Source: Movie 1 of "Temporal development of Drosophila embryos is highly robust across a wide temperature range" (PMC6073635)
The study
The authors film Drosophila embryos from the blastoderm stage until larvae leave the egg shell, at controlled temperatures. They score by eye when visible developmental landmarks occur, and measure how much this timing varies between embryos, temperatures and species.

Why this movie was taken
It shows embryos of three species for comparison. The panels are labelled D. simulans (top), D. melanogaster (middle) and D. virilis (bottom). The inbred lines in the study were Rakujuen, OregonR and viri-HUE, respectively. Embryos were not dechorionated; they were aligned on an apple juice agar plate, covered in Halocarbon oil 27 to make stages visible, and imaged on a stereomicroscope. There is no fluorescent marker; colours are those of the transmitted-light image. Experiments were recorded every 2 min; the interval between movie frames is not stated, and many frames are duplicates. A clock in minutes is printed in the last frame (1828 min), and text may name events. The temperature of this movie and the scale are not stated.

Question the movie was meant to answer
How do the appearance and timing of embryonic development compare among the three species?

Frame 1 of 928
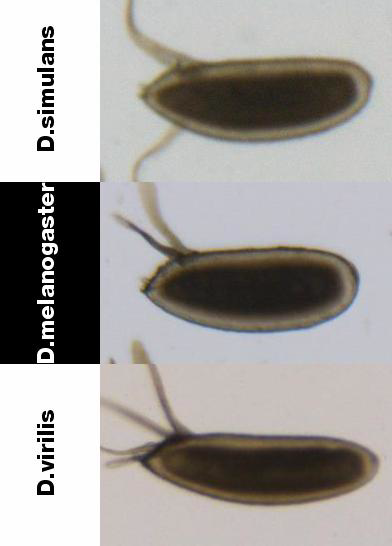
Each of these three eggs holds an embryo at or near the blastoderm stage, when development is still organised as a single layer around a store of yolk. Lipid droplets and yolk granules scatter and absorb the transmitted light, so the yolk forms the dark core, while the yolk-poor cortex forms the clear rim that runs without a break around all three embryos. In Drosophila generally, nuclei divide in a shared cytoplasm, migrate to this cortex and are then enclosed by membranes growing inward. Individual nuclei and membranes are not resolved here, so I cannot say how far cellularisation has gone. No furrow or fold interrupts the yolk outline, which suggests gastrulation has not begun.

The chorion is intact, and its respiratory appendages mark the dorsal anterior, beside the pointed micropyle end. D. virilis carries four appendages, as is known for its group, whereas two are visible on each of the others; its egg is also more slender.

Gastrulation, germ band movements, head involution, gut and muscle formation, tracheal filling and hatching should follow, each redistributing yolk or changing transparency. The comparison asks whether the three species pass through these landmarks in the same order and at the same pace.

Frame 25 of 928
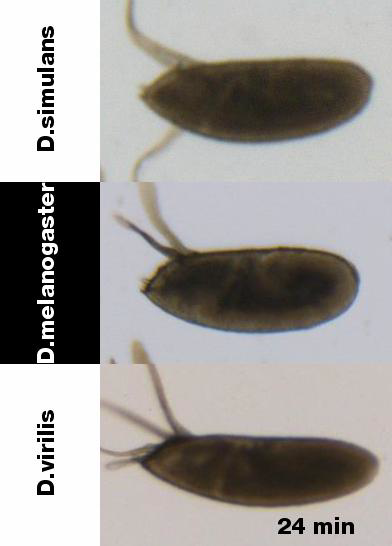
All three embryos have gastrulated and are now extending their germ bands. The cephalic furrow, an infolding that separates head from trunk, cuts obliquely through the yolk behind the head. The clock counts from its appearance, labelled at 0 min in every panel, so this synchrony is probably imposed by alignment. D. virilis already shows a faint furrow about 8 min earlier.

In D. melanogaster, a dorsal posterior notch at 0 min becomes a deeper pocket that advances to mid-dorsum by 24 min, while transverse dorsal folds crowd ahead of it. This is the posterior midgut primordium, probably carrying pole cells, pushed forward as the trunk lengthens and bends over the posterior pole. In this species, apical constriction forms the pocket and myosin-driven cell intercalation contributes to extension; neither is resolved here.

D. simulans shows similar dorsal folds by 8 min and its pocket advances almost as fast. D. virilis forms its dorsal posterior pocket earlier, between about -16 and -8 min, but moves it at roughly half the speed: the same quarter of the egg length takes about 30 min instead of about 15. Its extension is therefore slower from the start, and its tissue movements were already under way when the clock was set.

The clear rim has become thick and hazy, consistent with tissue replacing the simple blastoderm layer and displacing yolk.

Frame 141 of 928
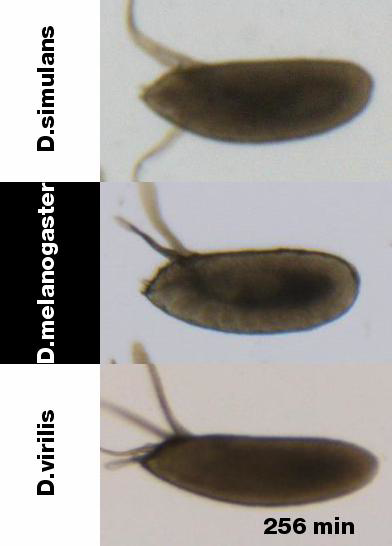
The D. melanogaster embryo completes the fast phase of germ band extension and then spends hours subdividing the lengthened trunk. Its midgut pocket moves from mid-dorsum to just behind the head between 24 and 64 min, leaving a pale band of tissue folded over the yolk. Front movement then nearly stops. The pale interior expands and the yolk becomes concentrated posteriorly, probably as gut primordia and mesoderm grow and spread inside. By 216–256 min, regular indentations divide the ventral band, consistent with segmental furrows, where epidermis folds at boundaries set earlier by the segmentation genes. I see no clear germ band retraction yet.

The other two embryos make the same decelerating advance. Along the dorsal side, the front of the folded tissue passes about two-fifths of the way back from the head end by roughly 50–60 min in D. melanogaster, 85–110 min in D. simulans and 110–120 min in D. virilis, then creeps or stands still. D. virilis also keeps a pale furrow-like line behind the head at 104 min, lost by 176 min, whereas the cephalic furrow is gone from D. melanogaster by 64 min. Both signs suggest slower progress in D. virilis. D. simulans shows no lead over D. melanogaster at this stage, although its segments are not resolved.

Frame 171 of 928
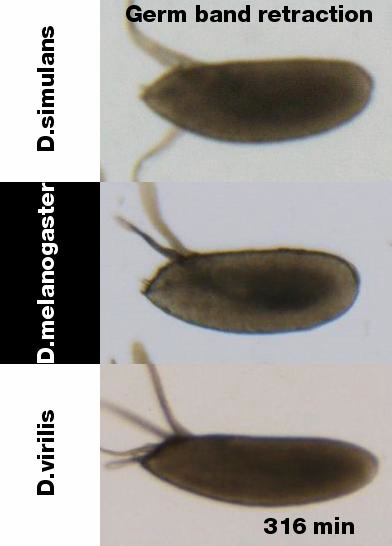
The D. simulans embryo is entering germ band retraction: the authors' label appears on its panel between 288 and 292 min, while the other two remain unlabelled. Retraction reverses the earlier fold, drawing the tail end from behind the head back toward the posterior pole. On its dorsal side, the boundary between the yolk behind the head and the folded tail tissue creeps backward, from about one-third of the egg length to nearly two-fifths by 316 min. This slow start fits the label, although single cells are not resolved.

In D. melanogaster, the same boundary is still stationary, so its tail end has not begun to withdraw. Its yolk nevertheless changes from a posterior concentration to a broader central-posterior mass by 316 min, while the pale interior ahead of it shrinks. This probably reflects gut primordia and mesoderm shifting as retraction approaches. In this species, the amnioserosa helps drive retraction through cell shape change and integrin-dependent contact with the germ band; neither is visible here. The ventral segmental indentations become less distinct.

D. virilis also holds its tail edge still, with yolk little changed. D. simulans therefore has a small lead over D. melanogaster that the tissue itself supports.

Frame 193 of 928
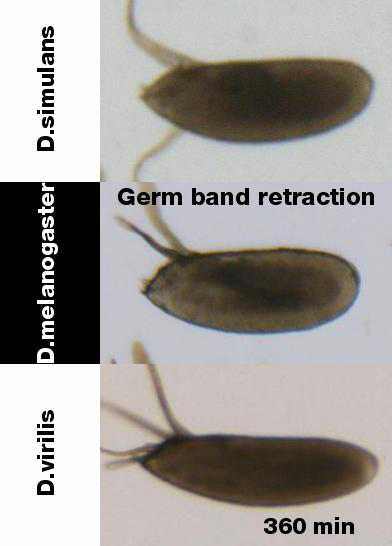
The D. melanogaster embryo is now retracting its germ band: the authors' label appears between 316 and 320 min, about half an hour after the D. simulans label. The tail edge starts back at about this time and travels from one-quarter of the egg length to nearly mid-dorsum by 360 min. Yolk moves as expected. It spreads forward and dorsally from its central-posterior mass, so that by 344–360 min a dark lobe lies under the dorsal surface behind the head, while the region near the posterior pole becomes paler. As the tail end withdraws, it probably vacates the dorsal side, leaving yolk there beneath the thin amnioserosa, and fills the posterior with tissue. A small clear gap opens at the dorsal edge behind the head by 352 min, perhaps fluid beneath the eggshell.

D. simulans is further on: its dark dorsal patch lengthens behind the head and its tail edge accelerates past mid-dorsum by 360 min.

D. virilis has no retraction label, and its tail edge stays in place. Its posterior tip clears, perhaps as the embryo draws away from the shell. This fits slower progress, but each species is represented by one embryo.

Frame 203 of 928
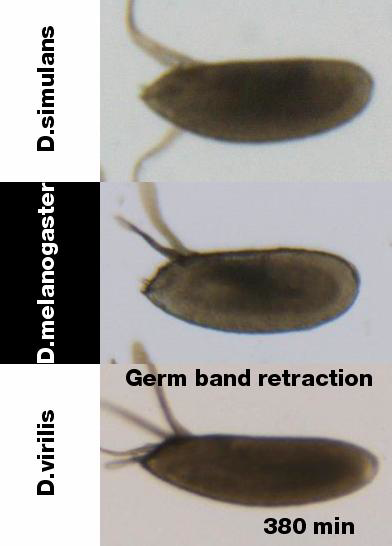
The D. melanogaster and D. simulans embryos are well into germ band retraction, and D. virilis is now scored as starting. In D. melanogaster, the dorsal yolk lobe broadens backward and gains a steep posterior edge just behind mid-dorsum by 376–380 min, while the posterior-ventral yolk fades. The retreating tail end probably lies just behind that edge, leaving yolk beneath the amnioserosa as the germ band shortens and the tissue-filled posterior thickens.

D. simulans shows the same boundary farther back. Its dark dorsal yolk extends from just behind mid-dorsum to almost three-quarters of the way back within 20 min, the fastest part of its retraction, and the paler posterior cap becomes more distinct. It reaches any given position ahead of D. melanogaster, supporting the small lead.

The D. virilis label appears between 376 and 380 min, about an hour after D. melanogaster's. A faint boundary lies at just over one-third of its egg length on the dorsal side and has only begun to creep backward, by about 1–2% of the egg length. Onset therefore still rests mainly on the authors' scoring, but that boundary gives it slight support; the sequence is shared, and this embryo is slower.

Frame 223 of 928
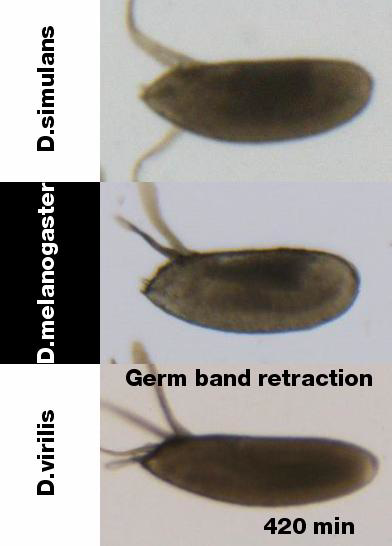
The D. melanogaster embryo is finishing germ band retraction. The steep posterior edge of its dorsal yolk moves from near mid-dorsum to almost three-quarters of the way back by about 416 min, then nearly stops. Paler tissue thickens behind it, as expected if the tail end has almost reached its posterior position, leaving yolk beneath the amnioserosa.

D. simulans has already reached this configuration: its yolk edge hardly moves, and the authors label head involution between 388 and 392 min. In Drosophila generally, this process carries the head segments inside the body while the dorsal epidermal fold advances over them. Its opaque head hides these movements, so onset rests on scoring, but the halted yolk edge fits the end of retraction. D. melanogaster reaches a similar edge position roughly 30 min later, close to its earlier lag.

D. virilis is retracting very slowly. Its faint dorsal boundary moves back by only about 3% of the egg length in 40 min, whereas the other two embryos crossed more than a quarter of it in a similar time at their fastest. The onset label is therefore matched by a real, though gradual, withdrawal of its tail end.

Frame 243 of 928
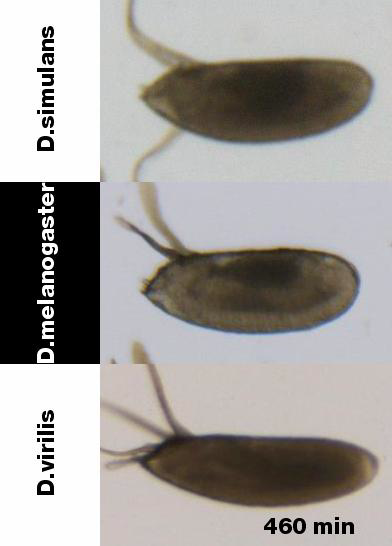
The D. melanogaster embryo passes from germ band retraction into head involution, labelled between 436 and 440 min, about 50 min after the D. simulans label. The posterior edge of its yolk stops near three-quarters of the way back and then edges slightly forward, so retraction has essentially ended. The main change is at the front: the dorsal yolk lobe gradually pulls back from the head and becomes more compact, leaving paler tissue and a brighter dorsal gap behind the head. Head tissues are probably rearranging while the midgut primordia begin to enclose the yolk. In this species, dorsal closure overlaps with head involution as epidermis advances over the amnioserosa; the slight forward turn of the yolk edge may be its first sign, although the epidermis itself is not resolved.

D. simulans shows a similar shift. Its yolk concentrates in mid-body, and its head and anterior tip become paler, which fits involution under way and gives its earlier label some visible support.

D. virilis keeps its clear posterior tip and continues its slow retraction, the dorsal boundary moving from about 40% to 45% of the egg length. Most of the withdrawal still lies ahead of it.

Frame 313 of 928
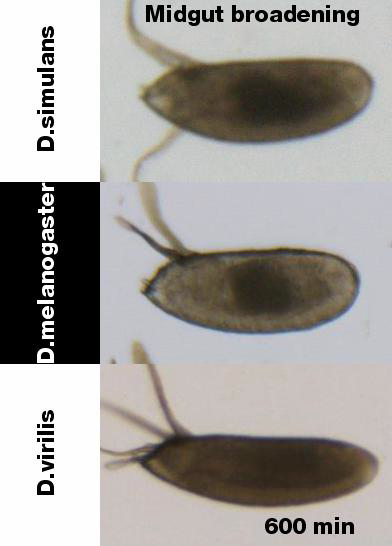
The D. melanogaster embryo is gathering its yolk into the forming midgut. The yolk starts as a long lobe against the dorsal surface, shortens through 528 min, then deepens ventrally into a compact mid-body block by 552–576 min. In this species, anterior and posterior midgut cells migrate along the visceral mesoderm, meet, and spread around the yolk, which is probably what reshapes it here, though the gut wall is not resolved. The window of yolk touching the dorsal surface shrinks from both ends and is lost by about 600 min, and the bright gap behind the head has nearly gone. This suggests that epidermis has replaced much of the amnioserosa as dorsal closure nears completion.

D. simulans loses its dorsal yolk window by about 550 min and forms a similar dense mid-body mass that lengthens backward; the authors label its midgut broadening between 572 and 576 min. D. melanogaster carries no such label in these frames, consistent with its continuing lag.

D. virilis completes germ band retraction in this interval. Its tail edge speeds up after about 500 min, passes the middle of its journey near 544 min and approaches the posterior pole by 584–600 min, as a notch travels back along the dorsal outline and the clear posterior tip is filled. Most of the travel takes about 150 min, against 72 min in each of the others, so retraction itself is prolonged. It shows no compact midgut mass.

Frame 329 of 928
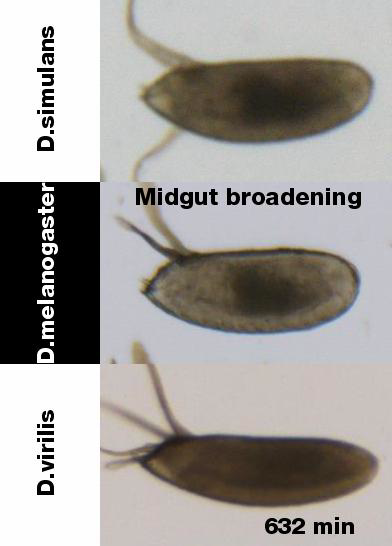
The D. melanogaster embryo reaches the authors' midgut broadening stage, labelled between 628 and 632 min, about 55 min after D. simulans. Its yolk block loses its square posterior edge, tapers backward and sits farther from the dorsal surface, with paler tissue above. The closing midgut is probably reshaping the yolk into a sac as dorsal epidermis and muscle thicken over it, though neither gut wall nor epidermal edge is resolved. No midgut constrictions are visible yet. The ventral body wall stays finely scalloped, consistent with segmentation.

D. virilis is scored as starting head involution between 600 and 604 min, about 165 min after D. melanogaster. Its tail edge has just come to rest near the posterior pole and its clear posterior tip has filled, so in all three embryos this label follows the end of retraction by about 10–30 min. At retraction onset the lag was only about an hour; the extra delay accumulated while its germ band retracted slowly. Its ventral band becomes slightly more distinct, but the head movements themselves are not resolved.

D. simulans changes little; its yolk mass shifts slightly backward.

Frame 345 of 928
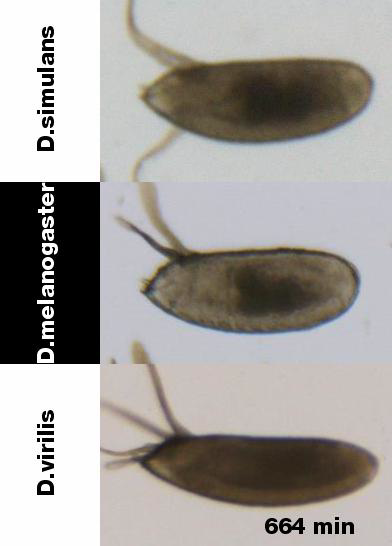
The D. melanogaster embryo keeps remodelling its yolk-filled midgut over these 32 min, slowly and without a new landmark. The front of its yolk mass becomes a steeper, cleaner edge, while a shallow dorsal step behind it and a tapering rear give the mass a less regular outline. The midgut epithelium is probably closing around the yolk and confining it to a sac, with foregut, head and muscle tissue filling the paler region ahead, though no gut wall is resolved. The label disappears by 664 min, but it only marks onset, so this does not mean broadening has finished.

D. simulans shows a similar change: its mid-body yolk stands out more strongly from the head tissue and from the pale posterior cap. A shallow notch in its dorsal yolk edge at 664 min could be an early gut fold, but it is too slight to call a completed midgut constriction.

D. virilis forms no distinct yolk sac, consistent with its scored lag. Its anterior tip starts to clear, as the tips of the other two did after their own head involution labels, which probably shows the head drawing back from the shell. The rear edge of its dorsal yolk stops advancing and turns slightly forward near 640 min, perhaps as dorsal closure begins.

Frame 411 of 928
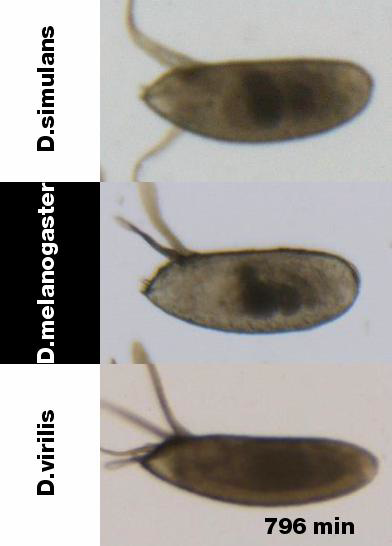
The D. melanogaster midgut is now subdividing into chambers. Narrow pale clefts cross its yolk mass by 708 min, a ventral notch deepens by 728 min, and the clefts then tilt until the yolk forms unequal, oblique lobes by 776–796 min. In this species, three constrictions divide the midgut into four chambers, formed by the visceral mesoderm under Hox and Wingless control [PMC11977022, PMC9275821]. The clefts are probably these constrictions, and the tilting suggests that the gut is starting to coil, though the muscle and gut wall are not resolved.

D. simulans shows a dorsal notch that deepens until a pale division separates a dense front chamber from a weaker rear one by 728–752 min. Its opacity prevents a fair comparison of constriction onset.

D. virilis gathers its yolk toward mid-body, with paler tissue ahead and below, while its anterior tip clears strongly. The rear edge of the yolk touching its dorsal surface moves forward from about 83% to 67% of the egg length, as in the other two embryos after retraction. This probably reflects dorsal closure covering the yolk and early midgut enclosure. The yolk remains undivided, consistent with its lag.

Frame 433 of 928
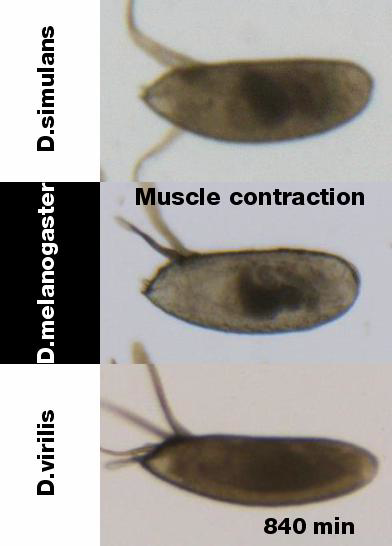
The D. melanogaster embryo is now scored as starting muscle contraction, labelled between 796 and 800 min. In this species, body-wall muscles form by myoblast fusion, attach to tendon cells and first twitch without neural drive; coordinated, neurally patterned movement comes later. Individual twitches are too brief to follow here, but displacement of its internal tissues between time points rises above its earlier level from about 828 min, which supports the score and suggests that the first contractions were weak.

Its midgut keeps coiling. The oblique yolk lobes give way to a curved, narrowing mass, and a pale arc opens above it by 808 min, becoming more loop-like by 832–840 min. Gut elongation and visceral muscle probably drive this folding, while body-wall contractions may shift the loops between frames.

In D. simulans, the upright front chamber tilts and the rear yolk becomes weaker and less regular, suggesting similar coiling. It carries no contraction label here and its interior shows no comparable rise in movement, although weak twitches would be hard to see in this more opaque embryo.

D. virilis yolk remains undivided and changes little, consistent with its lag.

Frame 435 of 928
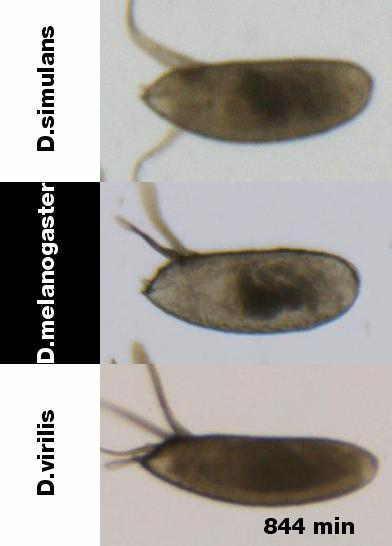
The D. melanogaster gut shifts slightly within these 4 min but passes no new landmark. The pale loop above its yolk becomes less ring-like and slants backward, while the main yolk mass stays in place below. So quick a change would fit body-wall or visceral contractions nudging the gut coils, but two time points cannot separate that from continued coiling or a small change in focus. The contraction label has gone, which does not mean movement has stopped, since labels mark only onset.

In D. simulans, the rear yolk blurs a little into the dense front chamber, too slight a change to call a new gut fold, and contraction is still not labelled. D. virilis does not visibly change; its yolk remains undivided.

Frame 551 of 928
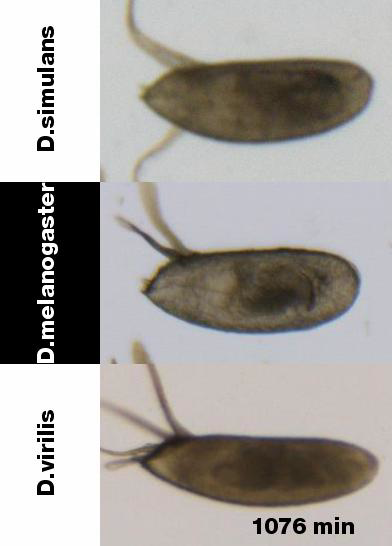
The D. melanogaster embryo is now moving and remodelling a coiled gut. Its pale loops and dark yolk change arrangement without steady direction, fitting contractions stirring the coils, while the yolk becomes less dense, probably as it is consumed and spread along a longer gut. By 1040–1076 min a thin dark arc lies behind the gut mass; it could be a gut fold, hindgut or Malpighian tubule.

D. simulans is scored for muscle contraction between 940 and 944 min, about 144 min after D. melanogaster. This reverses their earlier order. Its internal displacement rises sharply at about 944–952 min while its contrast is steady, so clearing of an opaque embryo does not explain the rise, although weaker twitches could have gone unseen before. Its dense front chamber breaks up and the gut coils. At 1076 min a dark patch appears abruptly at the dorsal posterior, probably the first gas entering its tracheae rather than yolk.

D. virilis reaches midgut broadening between 908 and 912 min, about 1.4 times the D. melanogaster time, as at head involution. By 1032–1056 min a clear cleft divides its yolk into front and rear lobes, so its midgut subdivides at about 1.5 times the D. melanogaster time. This favours proportional slowing over these stages.

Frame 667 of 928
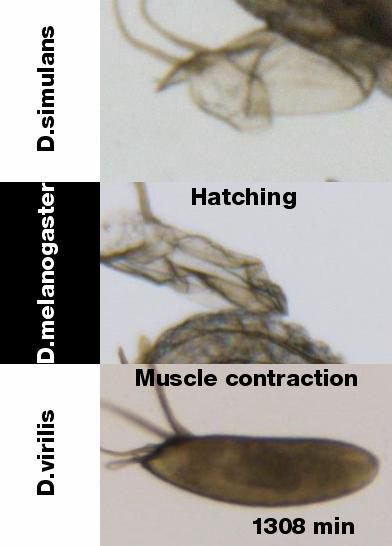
The D. simulans and D. melanogaster embryos become functional larvae and hatch within this interval. Their tracheae fill with gas, replacing liquid in the tubes; gas refracts light strongly, so the airways appear as dark lines. In D. simulans a line reaches the posterior spiracles by 1080–1084 min, just before its label at 1088–1092 min. In D. melanogaster dark trunks appear at the posterior at 1108–1116 min and extend forward along the body by 1124 min, when its label begins. Filling thus spreads through much of the network in under 20 min. In Drosophila, gas filling requires differentiated muscles [PMC4736026]; both embryos were moving well before it.

In D. melanogaster the yolk mass disperses, and the trunks shift between time points, fitting a larva moving inside its shell. Each larva leaves head first through the anterior end. The D. simulans head protrudes at 1256 min and the shell is empty by 1268 min; the D. melanogaster head protrudes at 1284 min and its collapsed shell is empty by 1300 min. The D. simulans lead has returned, despite its later contraction score.

D. virilis is scored for contraction between 1272 and 1276 min, about 1.6 times the D. melanogaster time. Its internal displacement rises at about 1250–1280 min, which agrees with the score, although weak early twitches could be missed. Its front midgut chamber meanwhile starts to tilt, as in the other two embryos when their guts began to coil.

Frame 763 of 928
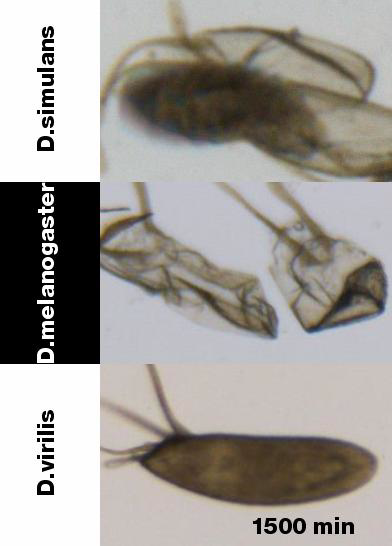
The D. virilis embryo is the only one of the three still inside its shell, and it is remodelling its gut at the stage when its muscles contract. Its mid-body yolk mass tilts obliquely between about 1308 and 1404 min, as the front midgut chamber did in D. simulans during coiling. From about 1456 min a faint dark loop or wedge lies in the posterior third behind a yolk mass that is still a compact oval at 1496 min. At 1500 min the interior is suddenly rearranged: the yolk looks mottled and the loop lengthens. A change this fast suits the moving embryo turning or squeezing its gut better than steady consumption of yolk. The gut wall is not resolved. The loop resembles the dark arc seen behind the D. melanogaster gut before filling, so it is probably hindgut, gut fold or Malpighian tubule. No tracheal line or filling label appears. At 1.4–1.6 times the D. melanogaster pace, filling would be expected only after about 1550 min, so this fits the existing lag.

The other two panels hold the empty shells, which neighbouring eggs and crawling larvae push about or cross. In the D. simulans panel, a neighbouring egg with scalloped, segmented contents appears to release its larva: a dark body reaches out beyond its anterior end at 1472 and 1488 min, and the egg is clear by 1492 min.

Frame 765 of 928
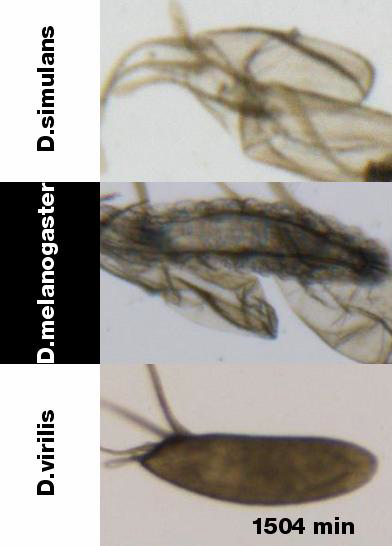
A free-living larva now crosses the D. melanogaster panel, and its gas-filled airways show what tracheal filling achieved. Two dark dorsal trunks run along its body, with finer dark branches reaching its sides, so gas appears to fill a connected network. In Drosophila, this network carries oxygen directly to the tissues through fine terminal branches. The paler region between the trunks probably includes gut and fat body. The larva enters and the neighbouring shell shifts within 4 min, fitting active crawling, although its parent egg cannot be identified.

In the D. simulans panel, the dark body leaves over the same interval, exposing clear, folded shells, so it too is almost certainly a crawling larva.

The D. virilis embryo stays in its shell. Its yolk keeps the mottled arrangement and its posterior loop becomes slightly less distinct, perhaps through contractions or gut movement, but no tracheal line appears.

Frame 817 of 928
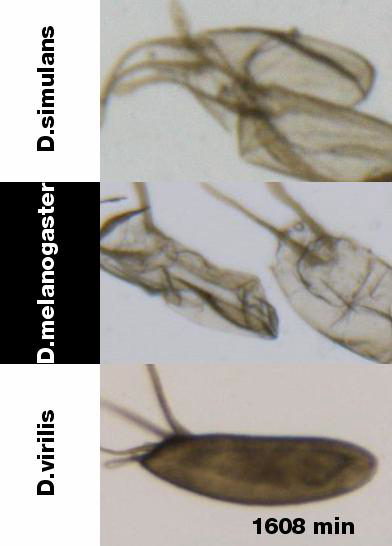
The D. virilis embryo is in late organ maturation inside its shell. Within 4 min of the previous frame its scattered yolk is again a compact mid-body patch, so the mottling was a passing rearrangement, as expected when a moving embryo shifts its gut. The yolk then stays darkest in mid-body. The dark loop in its posterior third varies in position and contrast and becomes sharper by 1584–1608 min, forming a wedge that narrows toward the posterior end. It has been present for about two and a half hours and does not spread forward, so it is probably hindgut, a gut fold or Malpighian tubule. In D. melanogaster a comparable arc appeared behind the gut more than half an hour before gas filling. Filling at 1.4 times the D. melanogaster pace would fall near 1560–1610 min, but no filling label and no line along the trunk appear yet.

The larva has left the D. melanogaster panel by 1508 min. Dark bodies, probably larvae, appear at the edges of both upper panels at 1520 min, and another larva crosses the D. melanogaster panel at 1552 min. The empty shells otherwise stay almost still, supporting larval crawling as the cause of their earlier shifts.

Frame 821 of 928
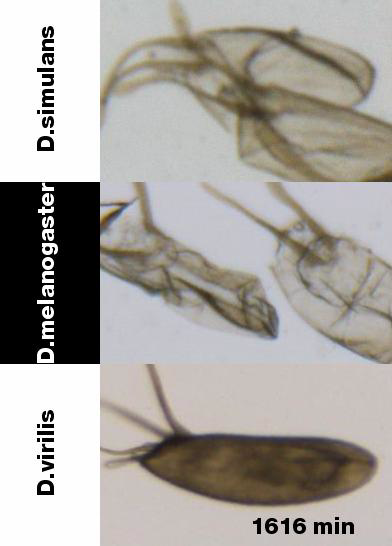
The D. virilis embryo is probably beginning to fill its tracheae with gas. At 1608–1612 min only the familiar posterior wedge is visible, but by 1616 min a dark line extends from it to the posterior tip, where the spiracles lie, and further lines run forward from it along the dorsal side. In D. melanogaster, filling likewise first appeared as dark dorsal lines at the posterior before spreading forward. The timing also fits, at about 1.45 times the D. melanogaster onset. The central yolk patch changes shape at the same time, so body-wall contractions probably moved the organs as well. No filling label appears yet, and no continuous line reaches the head.

In the D. simulans panel, a dark body, probably a crawling larva, covers the lower shell at 1612 min and has largely left by 1616 min. The shells return almost to their earlier positions, so larvae are still active there. The D. melanogaster shells barely change.

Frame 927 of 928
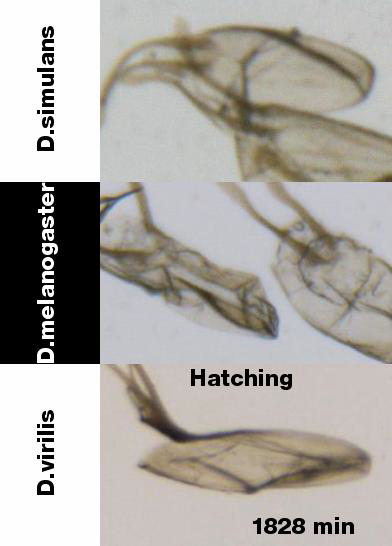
The D. virilis embryo fills its airways, completes its development and hatches, the last of the three. By 1620–1628 min dark lines run forward from the posterior tip along much of the dorsal side, and the whole body darkens within a few minutes, as it did in the other two embryos at filling; the label appears between 1620 and 1624 min. Gas probably spread through the trunks from the posterior. The organs then keep changing arrangement without steady direction, and the shifts become larger after about 1792 min, fitting a muscular larva working inside its shell.

At 1816 min the head protrudes through the anterior end, and by 1824 min the shell is clear and folded, with the dark flap bearing its appendages lifted. The larva probably forced open this lid-like region; in Drosophila, mouth hooks and body-wall movements help breach the shell.

Filling and hatching both come at roughly 1.4 times the D. melanogaster time, as head involution and midgut broadening did. Contraction, at 1.6 times, stands apart. Late detection of weak twitches could explain it, but visible movement also began near that score, so a relatively late onset remains possible. The landmark sequence is largely shared, with D. virilis roughly uniformly slower from the end of retraction onward, though one embryo per species cannot show variation.

